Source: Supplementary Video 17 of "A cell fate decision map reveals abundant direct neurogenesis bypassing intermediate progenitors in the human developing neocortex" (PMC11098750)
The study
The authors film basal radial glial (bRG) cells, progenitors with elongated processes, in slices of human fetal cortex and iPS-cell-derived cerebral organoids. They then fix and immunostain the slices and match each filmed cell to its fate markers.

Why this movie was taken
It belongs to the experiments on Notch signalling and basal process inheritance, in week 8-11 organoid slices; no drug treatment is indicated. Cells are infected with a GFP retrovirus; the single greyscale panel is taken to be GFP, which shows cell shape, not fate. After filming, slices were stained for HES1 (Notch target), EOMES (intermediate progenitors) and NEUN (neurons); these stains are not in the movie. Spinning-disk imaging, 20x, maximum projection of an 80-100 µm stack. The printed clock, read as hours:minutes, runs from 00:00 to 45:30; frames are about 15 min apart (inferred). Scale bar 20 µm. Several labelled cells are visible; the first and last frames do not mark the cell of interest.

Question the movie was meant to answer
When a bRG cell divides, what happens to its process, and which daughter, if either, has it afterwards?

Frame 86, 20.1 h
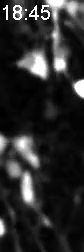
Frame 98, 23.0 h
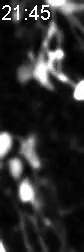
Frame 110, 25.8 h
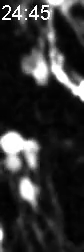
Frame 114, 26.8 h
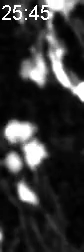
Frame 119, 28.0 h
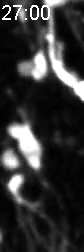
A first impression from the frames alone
The body count does not rise across the second 'division', and a dim neighbour vanishes just before it. At 24:45 the central group shows a bright sphere, a dim spindle, an oval cell and the first division's lower daughter. At 25:45 it still shows four bodies. The two bright ones lie close to where the sphere and spindle had been. A thin horizontal link between the bright edge cell and the spindle is visible around 18:45-20:45. The notes record the spindle vanishing while the sphere is round, then two bright cells, which supports division. But the spindle descends from a central pair visible since 00:00, and that pair's fate is unexplained. Three readings remain: the spindle was a dilated part of the bright cell, drawn in at mitosis; it was hidden and later uncovered beside a translocating cell; or the two cells shared cytoplasm, for example as sisters with an unresolved bridge. The choice decides whether this event can say anything about process inheritance.

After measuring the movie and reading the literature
Dim neighbour goes dark as bright cell divides
In one division in one movie, a dim elongated body beside a bright progenitor goes dark for three frames (about 45 minutes) while that cell shifts on to it and rounds up, and signal is back there after the cell splits in two; whether the dim body was part of the dividing cell or a separate cell pushed behind it is not settled.

The deciding test, whether the dim spindle and the bright cell are one cell, cannot be run on a saturated projection. What follows rests on one event.

The reader's observation holds. In frames 104-110 the bright cell at the left edge rounds up beside the spindle. Between frames 110 and 111 its centre moves about 10 um right, on to the spindle's upper part. For three frames there is one round saturated cell; at frame 114 it is replaced by two saturated bodies of almost equal area, 248 and 256 px. I take that as a division (about 90%), preceded by a shift like mitotic somal translocation.

Plain covering does not explain the loss. The spindle's lower part lies outside the sphere, and there its signal falls from 170-179 to 25-31. The oval neighbour also falls, by about 15%, so a small focus change is possible but far too small. In a true overlap at frame 62, uncovered pixels of the dim pair kept their signal, 104 against 106. That control does not exclude a neighbour pushed bodily behind the sphere.

Two readings remain. Drawn in, about 48%: there is a link before the jump, though its late rise may be the approaching cell's halo; the spindle and the faint process below it fade together; a dim tip is seen in the same place afterwards, though the lower daughter overlies it; and the fixed image has the oval plus two bodies here, depth coverage unknown. Radial glial fibres are known to thin in mitosis and re-expand (PMC5290330). Displaced neighbour, about 33%: frames 10-37 show two central bodies with no link to the edge cell, the crossing at frames 68-82 prevents certain tracking, and a dim patch lies under two bright bodies at 137-139.

Repeats are weak. One of four other movies viewed, Video 2, has a lobe that merges with a rounding cell before it divides, by eye only. Videos 3, 12 and 16 show no clear case, and the focal division in this movie has only a thin process.

Fig. 6e, the figure made from this movie, marks only the first division; its green daughter is the lowest cell. The second event is not discussed in what I read, and the paper's result is untouched. It should not be used to score process inheritance. Flow of cytoplasm and refilling are untested. Modest interest: probably a known behaviour, with a caution for counting cells in projections.

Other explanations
(a) Separate cell pushed or tilted behind the sphere, then uncovered, about 33%. FOR: two separate bodies early on; a dim tip and later a dim patch beside two bright bodies, close to the reader's refuting condition; planes 4-5 um apart. The frame-62 control does not test this, since that neighbour did not move. AGAINST: a body about 20 um long must fit behind a sphere of about 16-17 um for three frames and come back to the same place; no clear extra cell in the fixed image.
(b) Plain covering with the spindle unmoved, about 3%: rejected by the uncovered pixels and the frame-62 control.
(c) Bright cell translocated and uncovered a second cell, no division, about 4%: one saturated body becomes two of nearly equal area.
(d) Sisters sharing cytoplasm by an unresolved bridge, or fusion, about 4%: no link above background in frames 10-37; a bridge below detection is not excluded.
(e) Focus, splice or scaling, about 2%: the oval falls only about 15%; no repeated frames after the title hold at frames 1-9, and the frame differences at 110-114 come with the cell's own jump and split.
(f) Spindle cell died or left, and the lower daughter grew into its place, about 6%.

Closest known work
Nearest: PMC5290330 (opened at search passages). In human radial glia the basal fibre thins and almost vanishes as contents stream to the soma in M phase, with varicosities, then re-expands after mitosis; neuroepithelial cells retract the process and regrow it. Same: a process-like structure fades at rounding and signal is back within about an hour. Differs: here a body-sized swelling beside a cell that shifts sideways in projection, one event, identity inferred. What is left as new: only that such a swelling could pass for a neighbouring cell in a projection. PMC11098750 (source, opened): MST into the dominant thick process; emptying of a swelling not found in the passages read. PMC7467727 (opened): MST in oRG cells; nothing on swellings in the passages returned. PMC6710321 and PMC7892903: search results only, not opened.

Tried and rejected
Plain covering: rejected by pixels outside the sphere, with frame 62 as control; displacement is not rejected by it. Sister bridge: no link above background before frame 40. Integrated GFP of sphere plus spindle: not usable, saturated and clipped. Sphere diameter as a test of absorbed volume: 13.3-14.6 um before and 15.6-19.6 um after by the same fits, but the restricted arc gives 14.6-19.2 um after, overlapping the before values, so not relied on. Maxima along the spindle to count one or two bodies: vary by frame, undecided. Oval as a constant control: it drifts by about 15%. Not run: uncovered-pixel test in Video 2; viewing of MOESM14.

